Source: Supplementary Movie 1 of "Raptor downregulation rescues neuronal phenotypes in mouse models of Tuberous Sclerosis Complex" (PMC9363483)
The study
The authors delete Tsc1, a negative regulator of mTORC1, in mouse forebrain cells and neuronal cultures, and test what genetically lowering Raptor (mTORC1) or Rictor (mTORC2) does to signalling, cell size, brain structure, neuronal activity and survival.

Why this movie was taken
It is the control recording for comparing spontaneous activity between genotypes. It shows a primary hippocampal culture from one newborn Tsc1wt/wt;Rptorwt/wt;Emx1-Cre+ mouse: Cre is present, but Tsc1 and Raptor are intact. Neurons carry the calcium indicator jRGECO1a (AAV, synapsin promoter, added on day 2 in vitro; shown in grey, brighter when calcium rises) and were filmed on day 14. Single panel, wide-field fluorescence, 10x objective, no stimulus described. Recorded at 8.91 Hz; the video plays for about 32 s at 20 frames per second. About half of the file's frames are repeats and no clock is printed, so real elapsed time is uncertain. Scale bar 250 µm.

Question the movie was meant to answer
What spontaneous calcium activity, if any, do control neurons show, in single cells and across the field?

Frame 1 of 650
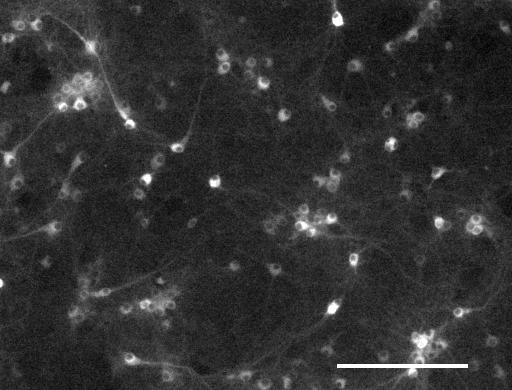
These are hippocampal neurons two weeks after plating, old enough in comparable cultures to have formed glutamatergic and GABAergic synapses and to fire spontaneously, often in network-wide bursts. Here some neurons sit alone and others in tight clumps, and several send long processes across the gaps. The finer axons, the synapses and any supporting glia are not resolved or not labelled, so the visible wiring is only part of the network. When a neuron spikes, voltage-gated channels, and NMDA receptors during synaptic drive, let calcium in; jRGECO1a brightens within tens of milliseconds and fades over several hundred, so it reports firing, especially bursts, rather than individual spikes.

Tsc1 and Raptor are intact, so the brake on mTORC1 and mTORC1 itself should both be present. This recording asks what baseline activity that normal signalling supports, and whether cells act alone or together.

At this moment most somata are dim rings around a dark nucleus, as expected for an indicator largely excluded from the nucleus, and a minority are much brighter. One frame cannot separate high calcium from heavy indicator expression, or from overlapping cells in the clumps. The field is probably near rest, but only changes over time within the same cell can show firing.

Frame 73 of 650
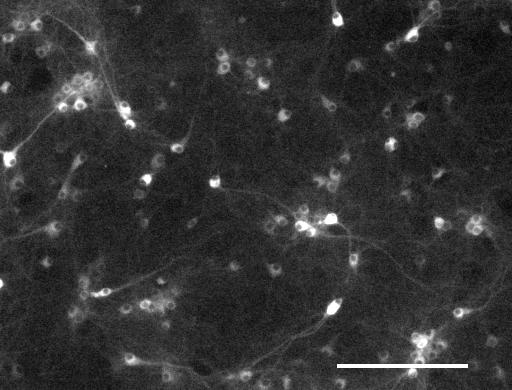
A minority of neurons fire while most of the field stays quiet, and they do so as two staggered sets rather than one by one. From frame 1 to about 25, the left-edge neuron and its thick process, the upper cell of the upper-left pair, two cells beside the lower-left cluster and a small cell near the right end of the top edge all load with calcium together. From about frame 35 to 57, the right-hand soma of the central clump, cells on that clump's left side, the large bipolar neuron below and the neuron near the upper right follow with their processes. By frame 73 several processes are dimming, but the left-edge and right-hand central somata remain saturated. Calcium rising along processes as well as in somata fits spikes invading dendrites, and plateaus of two to three seconds probably reflect sustained spike trains, since jRGECO1a alone should fade sooner.

Cells hundreds of micrometres apart that start together probably share synaptic input. In other 14-day hippocampal cultures, a subset of GABAergic neurons responds to excitation before the glutamatergic cells (PMC12839610), so some of these could be interneurons, but the synapsin-driven indicator cannot tell. A few other neurons dim from frame 1, so the field was not entirely at rest then.

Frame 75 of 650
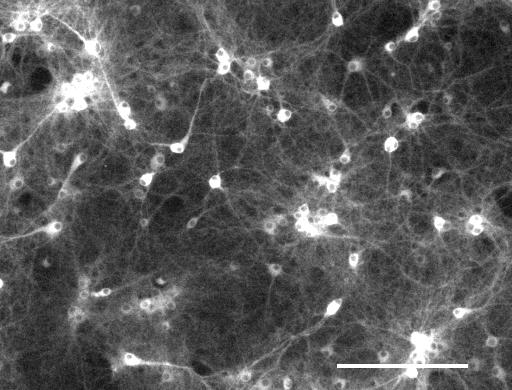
The culture has switched from scattered firing to a network-wide burst: most neurons across the field load with calcium together, within two video frames, probably 0.1–0.2 s. The dense clumps at upper left, centre and lower right surge, and isolated cells far from them join. Recurrent glutamatergic synapses probably drive this, with each firing neuron recruiting others until most fire spike trains. Synchrony over hundreds of micrometres is too fast for a slow glial or diffusing signal, but the frame rate cannot show where the burst began or whether the earlier active cells triggered it.

Calcium also rises throughout a mesh of fine dendrites and probably axons between the somata. These fine processes, which the first note called unresolved, were largely just too dim at rest.

Recruitment is incomplete: the lower-left cluster and several solitary cells barely change. They may be weakly connected or inhibited, while cells already near display saturation could hide a rise.

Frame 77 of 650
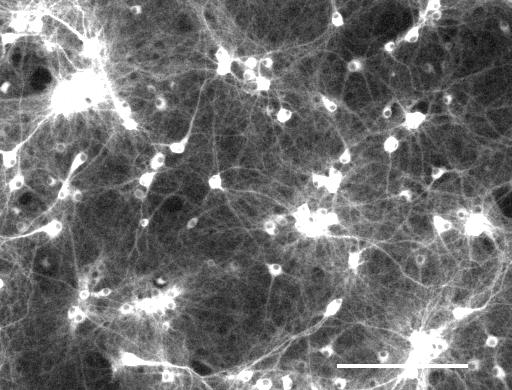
The burst is still building and recruiting: neurons already active load with more calcium, and late ones now join. The lower-left clusters, nearly at rest at frame 75, rise sharply by frame 77, so they were late rather than left out. This lag, probably about 0.1 s, fits activity spreading through several synapses to weakly or indirectly connected cells. Alternatively, they started together but needed more spikes before jRGECO1a rose visibly.

Calcium also climbs in the dendrites and probably axons radiating from the clumps, as expected if spike trains are adding calcium faster than pumps and exchangers remove it, with NMDA receptors probably contributing. The largest clumps now saturate the display, so their true peak is hidden. The small oval neuron left of centre stays within range, and its signal has about doubled since frame 73. Only a small minority, roughly a tenth of the somata that can be picked out, still show no clear rise.

Strong synchrony therefore occurs with Tsc1 and Raptor intact; it does not by itself signal Tsc1 loss.

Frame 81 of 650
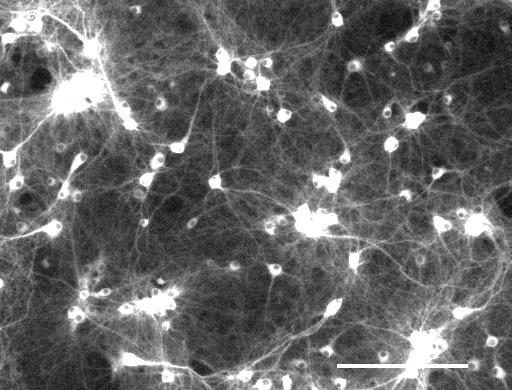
The burst has passed its peak in the fine processes: calcium is falling through the mesh of thin dendrites and probably axons, while most somata and thick dendrites stay loaded. The mesh dims steadily from frame 79 and the haze around the central and upper-left clumps shrinks, so network-wide spiking is probably slowing. Thin processes have a high surface-to-volume ratio, so pumps and exchangers should clear them faster than somata. Display saturation could hide an early fall in the brightest somata and clumps, but the small oval neuron left of centre, which never saturates, also holds near its peak, so the somatic lag is at least partly real.

Recruitment is not quite over. A neuron between the lower-left cluster and the solitary cell to its right, barely visible at frame 77, brightens progressively through frame 81, and a small cell near the bottom centre also emerges. They rise while the surrounding mesh fades, so this is not stray light from neighbours. They may be driven late through weak or indirect synapses, or released from inhibition.

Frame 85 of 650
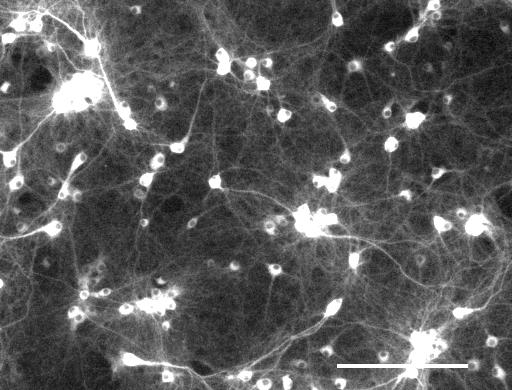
The burst is winding down: calcium keeps falling through the mesh of dendrites and probably axons, and no clear new neurons join. The mesh dims stepwise from frame 81 to 85 across the whole field, including around the upper-left, central and lower-right clumps. This shared decline suggests that the recurrent drive has collapsed network-wide. In similar cultures, depletion of releasable vesicles, calcium-activated potassium currents and GABAergic inhibition can end bursts; this recording cannot say which acts here.

Most somata and the thickest processes remain bright, while thinner dendrites, such as the one rising from the neuron below the upper-left clump, fade. This supports faster clearance in thin processes, although residual somatic spiking or display saturation could also contribute. The lower-left cluster is dimming enough for individual cells to stand out again, so its somata are beginning to recover too. Slow indicator unbinding means the fading signal probably outlasts the spiking.

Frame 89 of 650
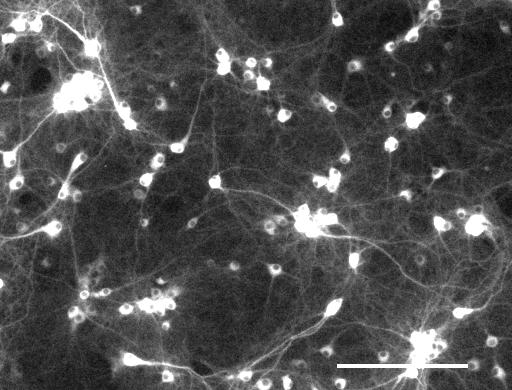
Recovery now reaches the somata: calcium has dropped far enough that cells packed in the upper-left clump begin to stand apart at its edge, and dark nuclei reappear in the small group just above the central clump. These somata had been saturating the display, so their decline may have begun earlier and only now shows.

The mesh of fine dendrites and probably axons keeps dimming across the field, and no neuron clearly re-brightens, so there is no sign of a second wave of recurrent firing. Pumps and exchangers are probably clearing calcium while jRGECO1a slowly releases what it bound.

Recovery is uneven. The neuron with the thick ascending process below the upper-left clump and the large one near the bottom left stay very bright. They may have fired longer, clear calcium more slowly because of a larger volume, or simply express more indicator; saturation prevents telling these apart.

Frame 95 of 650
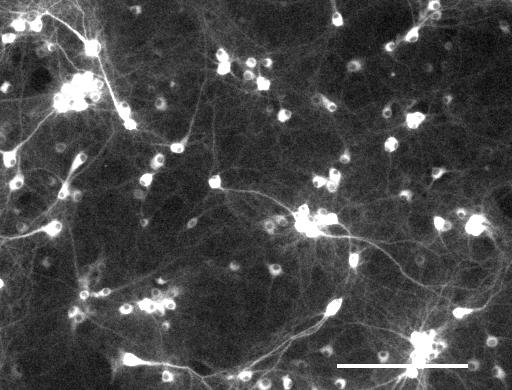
The network keeps recovering in silence: calcium falls in somata and thin processes alike, and no neuron clearly fires again. More nuclei now stand out in the upper-left clump, in the trio above the central clump and in the lower-left cluster, whose small neuron just beneath it dims markedly. The thin process descending from the small neuron left of centre sinks almost into background. The small oval neuron nearby, which the burst clearly recruited but never saturated, has lost well under half of its rise, whereas the mesh has lost about three-quarters. Bleaching or lamp drift would dim both in proportion, so the difference reflects calcium clearance.

Pumps and exchangers, plus slow calcium release from jRGECO1a, are probably enough to explain this smooth decay roughly a second after the peak. Synapses and membrane currents may still be recovering, which would make an immediate second burst unlikely, though silence alone does not prove refractoriness. The cores of the central and lower-right clumps remain saturated, so low-level firing there could go unseen.

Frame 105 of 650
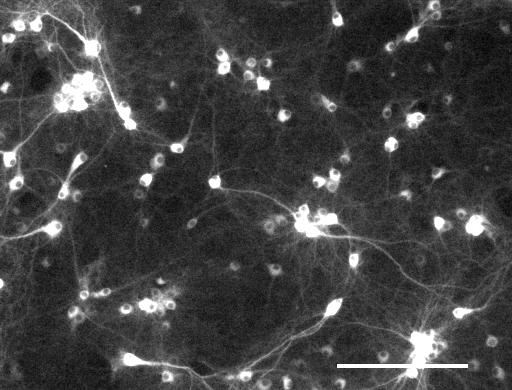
The network is in the slow tail of its recovery: calcium keeps draining from somata, and no neuron clearly fires again. The upper-left clump now resolves into many separate cells with dark nuclei, and a nucleus emerges in the lower cell of the bright pair at top centre, so somata that had saturated the display are back within range. Several weakly labelled neurons, such as the small cell at the end of the descending process left of centre, sink almost into background. Their earlier brightness was therefore mostly burst-evoked calcium.

The mesh changes less than it did just after the peak, as expected if thin processes have largely cleared while larger somata and slow jRGECO1a unbinding set the remaining decay. Fine processes around the lower-right clump stay visible, perhaps from residual calcium or simply dense, well-labelled neurites. The small oval neuron, never saturated, has now lost between a third and a half of its burst rise, so somatic clearance is well under way there too. The large bipolar neurons and the cores of the central and lower-right clumps are still too bright to judge.

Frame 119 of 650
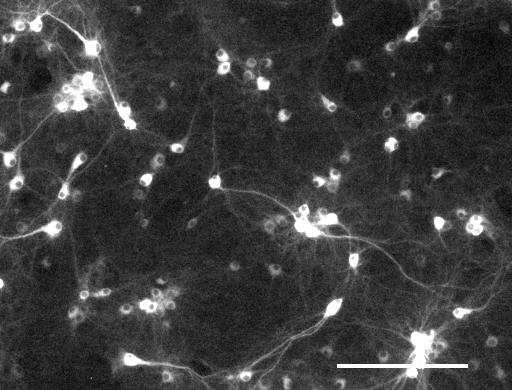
The network is still unloading calcium in the slow tail after the burst, with no clear new firing. The compact group at the far right, saturated until now, resolves into separate somata with dark nuclei. Its cells are therefore recovering too, and their brightness was at least partly burst-evoked rather than just heavy expression. The upper-left clump also dims gradually and opens further, and a nucleus begins to show in the large bipolar neuron near the bottom left, which earlier notes found too bright to judge.

Fine neurites around the lower-right clump fade as well, so some of their lingering signal was residual calcium and not only dense labelling. The decline is smooth but uneven between cells, which favours differing calcium loads and clearance over bleaching alone. A tail of probably about two seconds is long for jRGECO1a unbinding alone; slow extrusion of a large load, calcium released back from mitochondria, or weak residual spiking could prolong it. The central and lower-right cores remain saturated.

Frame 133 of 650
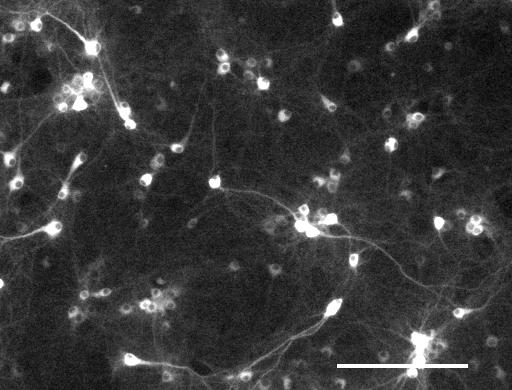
The network remains between bursts, with calcium still draining slowly and no neuron clearly firing, now probably about three seconds after the burst began. In the upper-left clump most somata keep dimming into separate rings, yet one triangular neuron at its lower edge stays saturated. The left cell of the small group in the upper-left corner also fades, as do the lower-left cluster and the group above the central clump. The thick process running down toward the pair right of the upper-left clump thins in brightness too, so even large dendrites are now clearing their load.

Neighbours in one clump share medium and illumination, so their different end levels probably reflect cell-specific calcium load, clearance or indicator expression. The triangular neuron could be heavily labelled or still calcium-loaded; saturation hides which. The gradual decline, without stepwise rebounds, gives little support for the residual spiking suggested earlier, though weak firing in saturated cores could be missed.

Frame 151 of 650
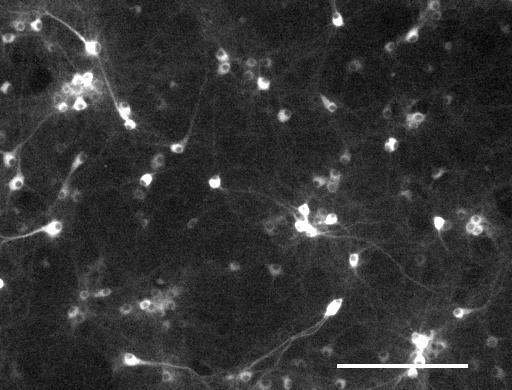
The network's post-burst silence ends with sparse firing: by frame 148 one soma at the top of the upper-left clump loads with calcium and stays bright through frame 151. The upper soma of the central clump also fills in around then, and fine neurites to its right become easier to see. Most of the field keeps dimming, so neither cell recruits the network. Probably almost four seconds after the burst began, these neurons can spike again, but recurrent synapses may still be depressed, or too few cells are active to ignite another burst. Shared input or chance could explain their similar timing.

Elsewhere, calcium clearance continues. The triangular neuron in the upper-left clump now shows its nucleus, so its saturation was at least partly burst-evoked calcium rather than heavy labelling alone. The lower cell of the pair beneath that clump dims sharply, as do the long processes on either side of the central clump. Nuclei begin to emerge in the lower-right core too, so it is also recovering.

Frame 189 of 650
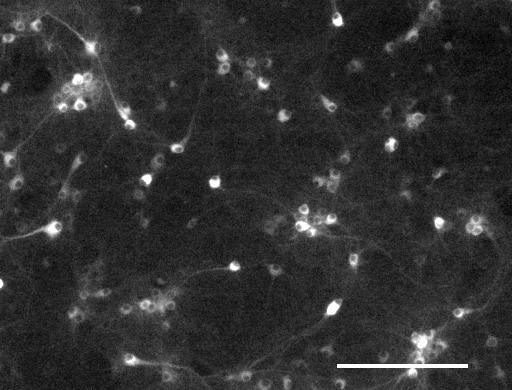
Sparse firing continues while the network stays below burst threshold, now about six seconds after the burst began, and some of it is loosely coincident. In the upper-left clump, the soma raised at frame 151 falls back over about a second, and at frame 181 the same neuron loads again, with a fan of fine neurites crossing the nearby thick process. This cell can therefore refire within two seconds. By frame 189 the fan has faded while the soma stays bright, supporting the idea that thin processes clear calcium faster.

Around the same frames, the neuron whose thick process runs to the left edge brightens again slightly, and a cell in the lower-right group and a solitary neuron right of the lower-left cluster begin to rise. The solitary neuron then fills strongly by frame 189, lighting a long process that curves toward the cluster, which does not surge with it. Shared input could link these starts; so could chance.

The process's calcium shows where spikes probably invaded, not whether transmission succeeded. Synaptic depression, inhibition or too few simultaneously active inputs could each explain the lack of spread.

Elsewhere clearance continues: nuclei appear in the central clump, its long axon-like process dims, and the paired processes of the large lower bipolar neuron fade. Much of their earlier brightness was therefore burst-evoked calcium.

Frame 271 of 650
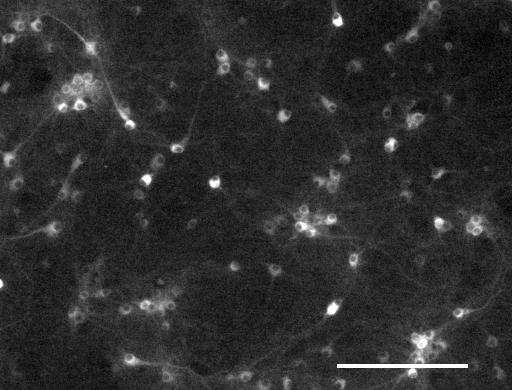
The culture settles into a quiet interval ten seconds or so after the burst began, with individual neurons unloading calcium and no second network burst. The soma that fired at the top of the upper-left clump is nearly back to a dim ring by frame 203. The solitary neuron right of the lower-left cluster stays bright to about frame 231, then falls with small rebounds by frame 271, as its curved process fades. That plateau of more than two seconds and stepwise decline fit a spike train that stops gradually, rather than a single spike.

The neuron whose thick process runs to the left edge, bright since the burst, dims steadily to about frame 230. It is not the left-edge neuron that fired before the burst: that cell has already fallen below its pre-burst level, as have the others that were active with it. The early set has therefore stopped its sustained firing. Nearby very bright somata and the small oval neuron barely change, so bleaching cannot explain such selective declines.

New activity is weak. A cell beside the bright soma near the far-right group rises briefly around frame 201, the neuron between the upper-right and far-right clusters around frame 223, and a cell in the lower-right group rises to a peak near frame 237 before fading. None recruits the network, so too few neurons may be firing together, or inhibition may hold.

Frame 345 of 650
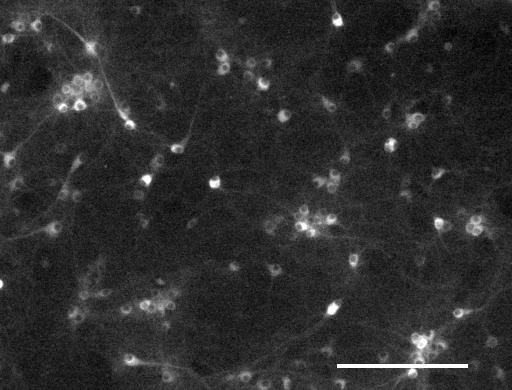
The network stays below burst threshold, now probably more than thirteen seconds after the burst, and most neurons sit near their resting calcium as dim rings around dark nuclei. The neuron between the upper-right and far-right clusters, slightly raised in the last interval, drifts down by frame 335, while the cell beside the bright soma near the far-right group was already back at rest. Each probably fired a little and cleared its calcium without recruiting others.

New firing is sparse and brief. A small cell just above the right end of the lower-left cluster jumps at frame 283 and loses half its rise in about 0.3 s, close to the indicator's own decay (about 0.4 s in cortical neurons, PMC4846379), so it probably fired only one or a few spikes. The cluster beside it does not follow. A solitary neuron between the top-centre group and the upper-right neuron also rises briefly around frame 299.

Calcium clearance is largely complete, so the continued quiet probably reflects too few coincident spikes, inhibition or incomplete synaptic recovery. The very bright, unchanged somata more likely carry heavy indicator or steadily raised calcium than a leftover burst load.

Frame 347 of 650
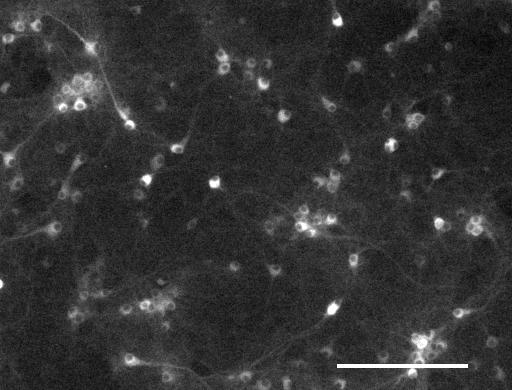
The network stays at rest, and this moment brings no sign of a new volley. The whole field brightens slightly and evenly between frames 345 and 347, including gaps without cells, so this is a shift in background light or detector level rather than calcium entry. Calcium signals in this culture follow cells and their processes, as the burst at frame 75 did; here the fine neurites right of the central clump, the arc below it and the somata keep almost the same contrast against their surroundings. No soma in the clumps or among the solitary cells clearly loads.

This matters because a faint mesh that appears to emerge everywhere at once could be mistaken for a weak distributed volley or the start of another burst. Single spikes confined to thin axons could still be missed at this magnification. The long quiet therefore continues, with recurrent excitation not engaged.

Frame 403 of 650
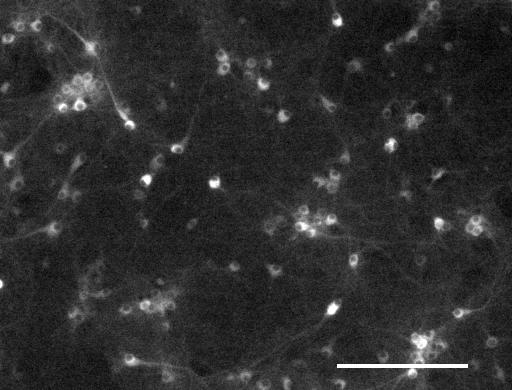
The network stays below burst threshold, now about seventeen seconds after its burst, but a few neurons fire briefly near the end of this interval. At frame 397 a soma at the top of the upper-left clump rises a little. By frame 399, probably about 0.1 s later, the small neuron at the end of the descending process left of centre jumps clearly, and the neuron with a short descending process below the central clump and a cell on that clump's left margin rise weakly. All are fading by frame 403. Such quick, small transients suggest one or a few spikes each. Their near-coincidence across the field fits weak shared input, though chance cannot be excluded.

The clumps do not surge and the mesh does not fill, so recurrent excitation failed to grow. The field-wide lift seen at frame 347 drains away evenly by frame 403 and reports nothing about the cells.

Neurons can therefore still fire in this quiet period. Keeping them from igniting a burst may be too few coincident spikes, inhibition or incomplete synaptic recovery; this recording cannot choose between them.

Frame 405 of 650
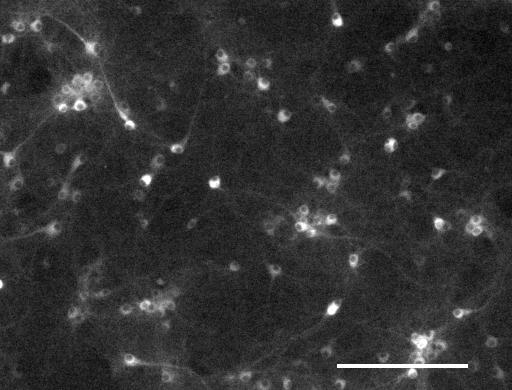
The network is still between bursts, and no neuron starts to fire from frame 403 to 405. The small neuron left of centre that fired at frame 399 continues to unload calcium, and its neighbours stay near rest. The field again brightens evenly, gaps between cells included, just as at frame 347; the neurites gain no contrast of their own, so this is another background shift and not calcium entry. The coordinated somatic loading that marked the true burst at frame 75 is missing, and recurrent excitation remains unignited.

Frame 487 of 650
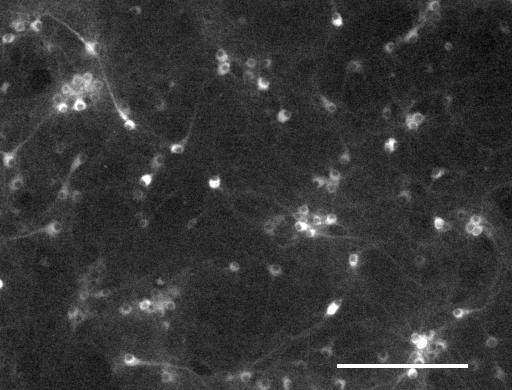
The network remains below burst threshold, now a little over twenty seconds after the burst, but a small coordinated event breaks the quiet at frame 439. Within about 0.1 s, the neuron near the upper right, a cell in the lower-left group beside the pair active early in the movie, the solitary neuron between the top-centre and upper-right groups and, more faintly, the central clump and the large bipolar neuron below it all rise. Fine neurites around the central clump gain contrast at the same frame and keep a little of it afterwards. The signals are far smaller than in the burst and most fade within about half a second, so each cell probably fired only a few spikes.

Several of these neurons, including the upper-right neuron and the central clump, are ones that fired before the burst. Their return together suggests a connected subset with shared drive rather than independent cells. Around frame 469 central-clump cells rise weakly again without the others.

Most somata hold steady, and the field-wide mesh does not fill. In other preparations, most vesicle depletion recovers within seconds to tens of seconds, so synaptic exhaustion is becoming a weaker explanation for the lack of spread. Inhibition, slow potassium currents or too few coincident spikes remain likely.

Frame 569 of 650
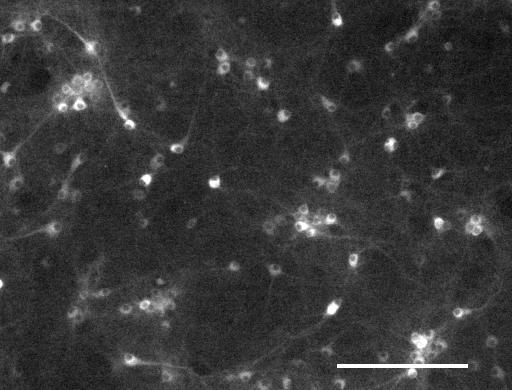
The sets of neurons that fired before the burst become active together again, about 25 seconds after it, without igniting the network. At frame 549 the central clump, the large bipolar neuron below it, a neuron near the bottom edge and the neuron near the upper right load together within one or two video frames, along with their processes. By frames 553 to 555, probably 0.2 to 0.3 s later, the early set follows: the left-edge neuron, the two cells beside the lower-left cluster with the process running between them, a small cell on the left and the one near the right end of the top edge. At the start of the movie this early set led and the central set followed, so the order is not fixed.

The rises are only about a quarter to a third of those before the burst in cells that stay within range, and are fading by frame 569. Smaller events come first: the lower-left pair at frame 489, and one cell on the central clump's left margin with another below the top-centre group near frame 533.

These cells probably belong to connected subsets with shared input. Their firing, clearly visible in somata and processes, does not spread, so sparse activity is present and what is lacking is enough drive, or enough release from inhibition, to recruit the rest.

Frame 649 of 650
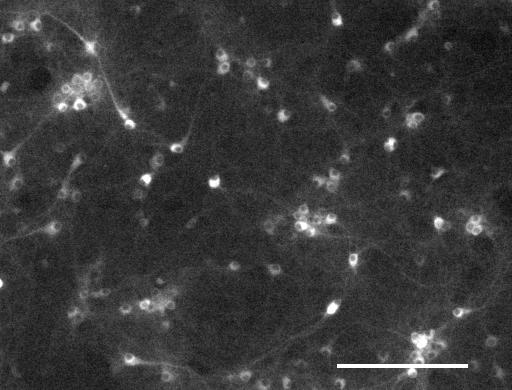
The recording ends with a few neurons still firing and no second network burst, about 30 seconds after the only one. A cell in the upper-left corner rises at frame 573, and the small cell above the right end of the lower-left cluster, which fired at frame 283, rises again near frame 583. At frame 615 the central set repeats its joint event: the clump, the bipolar neuron below it with its paired processes, and the upper-right neuron load within about 0.1 s and fade. The neuron just below the central clump then climbs in steps to a peak near frame 633 and is only partly recovered at the end. Its stepwise rise fits repeated spikes. The early set on the left does not join at frame 615, so the two sets are coupled only loosely.

Over the whole movie, these control neurons show staggered firing of two small sets, one burst recruiting most of the field, slow calcium clearance, scattered single-cell firing, and weak returns of the same sets. With Tsc1 and Raptor intact, the culture can therefore synchronise widely and also contain local activity without a burst. One burst from one culture cannot give a rate, or show that mTORC1 signalling sets this pattern; that needs the other genotypes.

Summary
Neurons in this culture fire singly, in small co-active sets, and once as a network, probably through recurrent synapses. Firing opens calcium entry routes, and jRGECO1a reports the load until pumps and exchangers clear it. Times are playback seconds; real time is uncertain but probably about a tenth longer. From the start to 3.6 s, one set (left-edge neuron, upper-left pair, cells by the lower-left cluster) and then a second (central clump, bipolar neuron below, upper-right neuron) load with calcium. At 3.7 s most of the field surges together, with distant clumps, solitary cells and a mesh of fine neurites joining. Late cells are added until about 4 s, while the mesh already fades. By 4.2 s (frame 85) recruitment has essentially ended, and calcium drains over several seconds, unevenly between neurons. From about 7.4 to 12 s, several neurons fire without recruiting the network, one of them twice. A quieter period follows, with brief single-cell events near 14 and 20 s. The central set then returns weakly at 22, 27.5 and 31 s, joined at 27.7 s by the early set. What ended the burst and kept later firing local is not shown: vesicle depletion, potassium currents, inhibition or too few coincident spikes are all possible.

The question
Control neurons are spontaneously active in both ways asked about. Single cells and small sets fire throughout (frames 1–73, 149–240, 283, 399, 439, 549–559, 615–633), and one network burst recruits most of the field (frames 75–85). No second burst occurs. After the burst, cells that had been firing before it fall below their pre-burst level and later return only weakly. The movie answers clearly what kinds of activity occur here, but only partly how much. One burst gives no rate, and another control recording of the paper shows two large field-wide rises and several smaller ones in the same span. Saturated somata hide peaks and low-level firing, and single spikes may be missed. The faint brightening at frames 347 and 405 is even across the field, cell-free gaps included, and is not activity. Whether this pattern depends on mTORC1 needs the other genotypes.

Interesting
First, the same sets of neurons are active before the burst and again, weakly, near the end. The early set leads at the start but follows the central set by a few tenths of a second near frame 553. Membership is clear; the cause is a guess: shared excitatory input, or interneurons, which in similar cultures can respond to excitation early (PMC12839610). GAD67 staining after imaging, and blocking glutamate or GABA-A receptors, would test it.

Second, these sets might help ignite the burst, as leader neurons consistently fire first in other cultures (PMC3704672). Confidence is low with one burst, because their later joint activity triggered none. Many bursts, plus optogenetic silencing or driving of these cells, would test leadership.

Third, calcium recovery differs between neurons. At frame 133 the far-right group has largely recovered, while the large lower bipolar neuron, the neuron whose thick process runs to the left edge (not the early-firing one) and the saturated neuron linked to the central clump keep bright processes. These may fire longer or clear calcium slowly; patch recording during imaging would decide.

